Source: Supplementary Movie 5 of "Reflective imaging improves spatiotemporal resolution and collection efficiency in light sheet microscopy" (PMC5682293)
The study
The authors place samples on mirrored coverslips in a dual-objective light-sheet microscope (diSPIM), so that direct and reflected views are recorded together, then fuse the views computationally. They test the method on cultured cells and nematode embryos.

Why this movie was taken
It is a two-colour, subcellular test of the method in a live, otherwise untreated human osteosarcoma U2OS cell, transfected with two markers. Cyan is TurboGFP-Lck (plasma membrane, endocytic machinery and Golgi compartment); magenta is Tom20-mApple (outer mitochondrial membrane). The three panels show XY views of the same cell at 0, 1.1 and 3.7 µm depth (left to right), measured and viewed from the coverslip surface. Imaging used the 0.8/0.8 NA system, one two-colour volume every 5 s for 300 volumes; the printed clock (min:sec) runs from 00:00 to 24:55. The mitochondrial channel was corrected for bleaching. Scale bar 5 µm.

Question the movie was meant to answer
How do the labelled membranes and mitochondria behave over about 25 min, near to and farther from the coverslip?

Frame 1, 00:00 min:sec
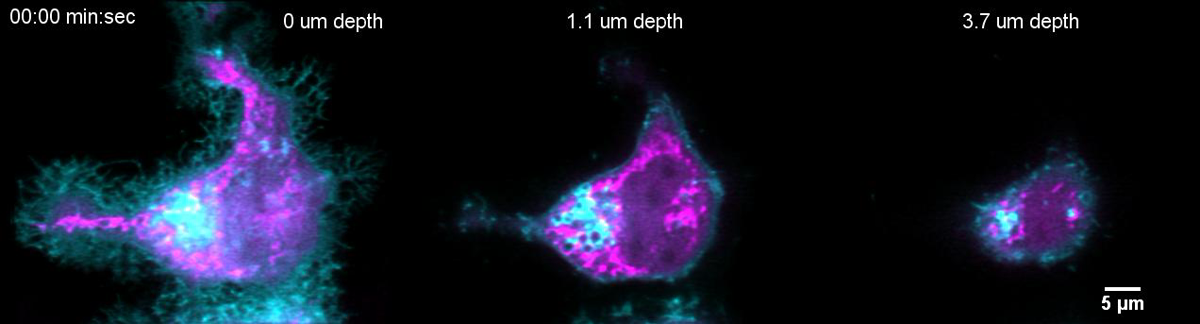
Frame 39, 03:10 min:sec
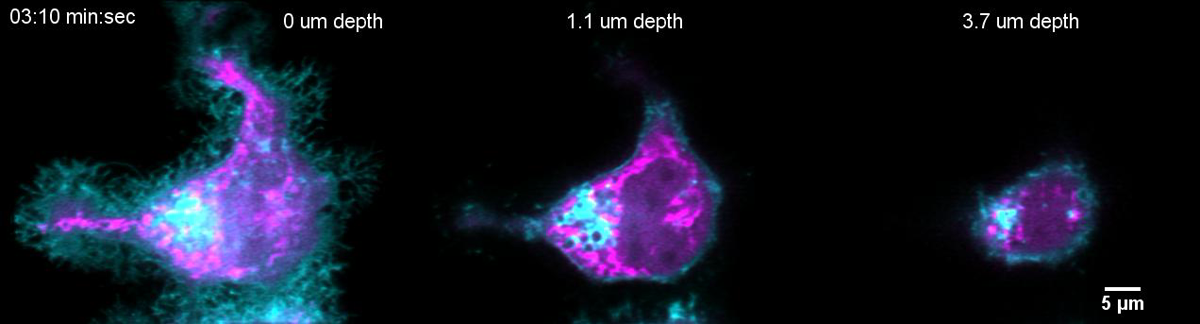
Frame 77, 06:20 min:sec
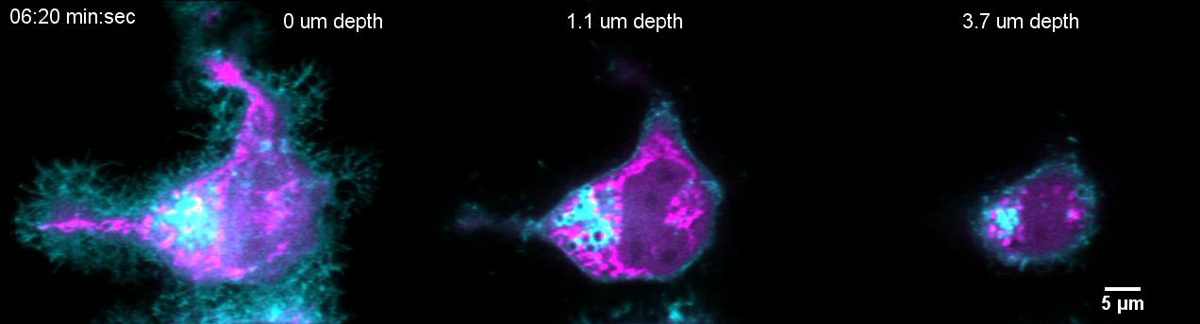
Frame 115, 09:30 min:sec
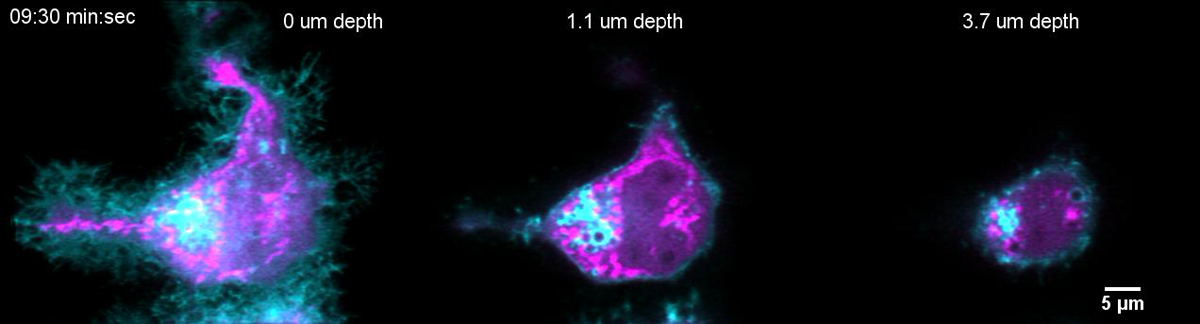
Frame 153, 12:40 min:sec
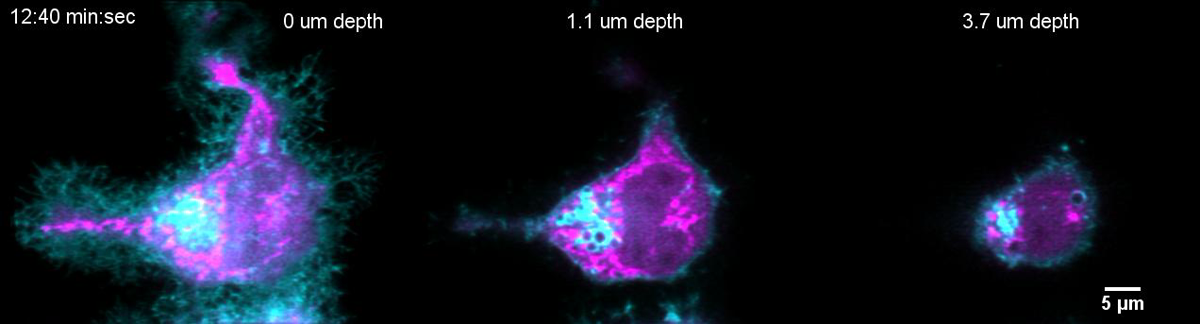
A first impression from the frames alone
A second Lck-positive organelle column lies opposite the Golgi and shifts inward with the vacuole. Seen: one or a few small Lck-bright puncta recur at 1.1 µm between the perinuclear mitochondrial band and the mitochondria inside the nuclear outline (clear near 03:10, 05:40, 07:05, 12:40 and 19:10). If the panels are registered as they appear, the puncta lie nearly beneath the vacuole and move inward with it. They are hard to find in the last frames. A mitochondrial group also appears at matching places in both planes. Inference: a vertical cytoplasmic pocket or groove in the nucleus may hold mitochondria, small endosomes and the vacuole. The planes are 2.6 µm apart and the vacuole rim is about 1.9 µm wide, so these are probably separate objects, which may exchange material. Loss of the puncta before the bright spot appears on the vacuole rim at about 23:00 is suggestive only.

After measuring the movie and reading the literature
Membrane dot beside, not beneath, a nearby vacuole
In one cell, a bright membrane dot stays near the edge of the nucleus for many minutes, close to but not under a large vesicle in a higher plane, and when it vanishes from its slice it has probably changed depth rather than disappeared.

Two limits come first. This is one cell with one vacuole, and three slices do not allow the XZ/YZ reslices that the column claim needs. No nuclear-envelope or endosome marker is present.

The puncta on the shoulder of the nucleus are real. The main one, P1, is seen at 1.1 µm to about frame 235 at a median of 24 background SD, where no sampled nuclear site passed the same threshold. It fades around frames 26-37, and its projected track jumps at frame 27, so one identity is secure only from about frame 44. A fainter punctum, P2, is distinct for about six minutes. Fig. 3d shows both, unmarked.

The geometry is not as proposed. Supplementary Movie 6 is a maximum projection of the same recording and fixes panel alignment. P1 lies a median of 18.6 px from the vacuole centre and never closer than 14.8 px, while the ring peaks at 6-7 px: roughly 2.6-3.0 µm, the printed bars of the two movies disagreeing by 15%. P1 is beside the vacuole. P2 did start within its footprint, and Fig. 3g shows a bright Lck cap on the vacuole, so a vacuole-associated membrane structure exists. It is not P1.

P1 and the vacuole both shift inward by about 9-10 px in x. Their raw positions correlate (0.83, 0.92) but short-term motion does not (0.01, 0.02), and timing differs. The mitochondrial band beside P1 shifts with it. Cortex and the lower mitochondrial group move much less, which counts against purely passive drift. A shared region of cytoplasm drawn inward is still my best explanation, as an inference. Whether the nucleus is grooved is untested.

The loss of the punctum is real in its slice, yet P1 continues in the projection to frame 250 with most of its brightness. In this one event it most likely changed depth, and was not absorbed by the vacuole then.

One lead remains. P1's last 10-20 projected frames point to within about 3 px of a bright spot appearing outside the vacuole rim at frame 274. A longer fit misses by about 5 px, an existing rim spot lies 4 px away, and a 2 min gap separates them, so I give docking 0.18.

The paper names the vesicle and its mitochondria and plots volume 1, but does not discuss the puncta. The nearest independent paper opened, PMC5362417, shows late endosomes in marked nuclear invaginations; docking on larger endosomes is known (PMC9359993). What is left is a modest, unlabelled example of ordinary trafficking.

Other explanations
1) A vertical Lck organelle column beneath the vacuole, moving as a unit: 0.1. For: raw trends agree; P2 starts in the footprint; the cap of Fig. 3g. Against: P1 never within 14.8 px of the centre; different timing; detrended r about 0.
2) Blur or ghost from other planes: 0.03. Against: LoG at the P1 site at 3.7 µm mostly under 18, versus 41-85 at 1.1 µm while bright; sharp in Fig. 3d. Weakly for: at 0 µm it was 29 against 64 at frame 1, falling to about 1-5 from frame 151 on, so early P1 may extend in z.
3) Nuclear groove or invagination: about 0.35, compatible with the best explanation. For: mitochondria inside the apparent nuclear outline in several planes. Untested: no envelope marker; a sloping or narrower nucleus would look the same.
4) P1 lost by fusing with the vacuole near frame 240: 0.05. Against: it continues in the projection to frame 250, well separated from the ring.
5) P1 destroyed or bleached, with a different object continuing in the projection: 0.1. Against: the projected track has no >2 px step after frame 27.
6) P1 later docks at the rim: see novel_case.

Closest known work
PMC5682293 (passages and Fig. 3 read): same cell, arrangement visible in volume 1. Left as new: persistence of P1, its lateral offset, and its exit from the plane.
PMC5362417 (opened, passages; nearest independent paper): Rab7 late endosomes in nuclear-envelope invaginations, with SUN2 marker and live imaging. Same: endosomes in a nuclear recess. Differs: markers, extracellular-vesicle cargo; no large vacuole. Left as new here: only an unlabelled single-cell example.
PMC9243388 (opened, passages): review of nuclear folds and nucleoplasmic reticulum, including late endosomes in invaginations. No tracking of this kind.
PMC9359993 (opened, passages): vesicles dock by kiss-and-run and fuse with sorting endosomes in HeLa cells and worms. Differs: identity and contact shown; here neither.
PMC8325962, PMC2726762, PMC3091875 (search abstracts only): macropinosome and endosome maturation.

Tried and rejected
Whole-panel cross-correlation gave mid-deep offsets 401 (red) and 413 px (green); planes hold different structure, so an identifiable bright spot in the projection was used. The first ring search locked near (678,208), by the separate bright spot at 3.7 µm, until about frame 90, and was replaced by local tracking. Track of P1 at 1.1 µm after frame 235 is noise and was discarded. No duplicated frames. XZ/YZ reslices cannot be made from three slices. Fine speckle in green over mitochondria was treated as processing or compression texture (inference).

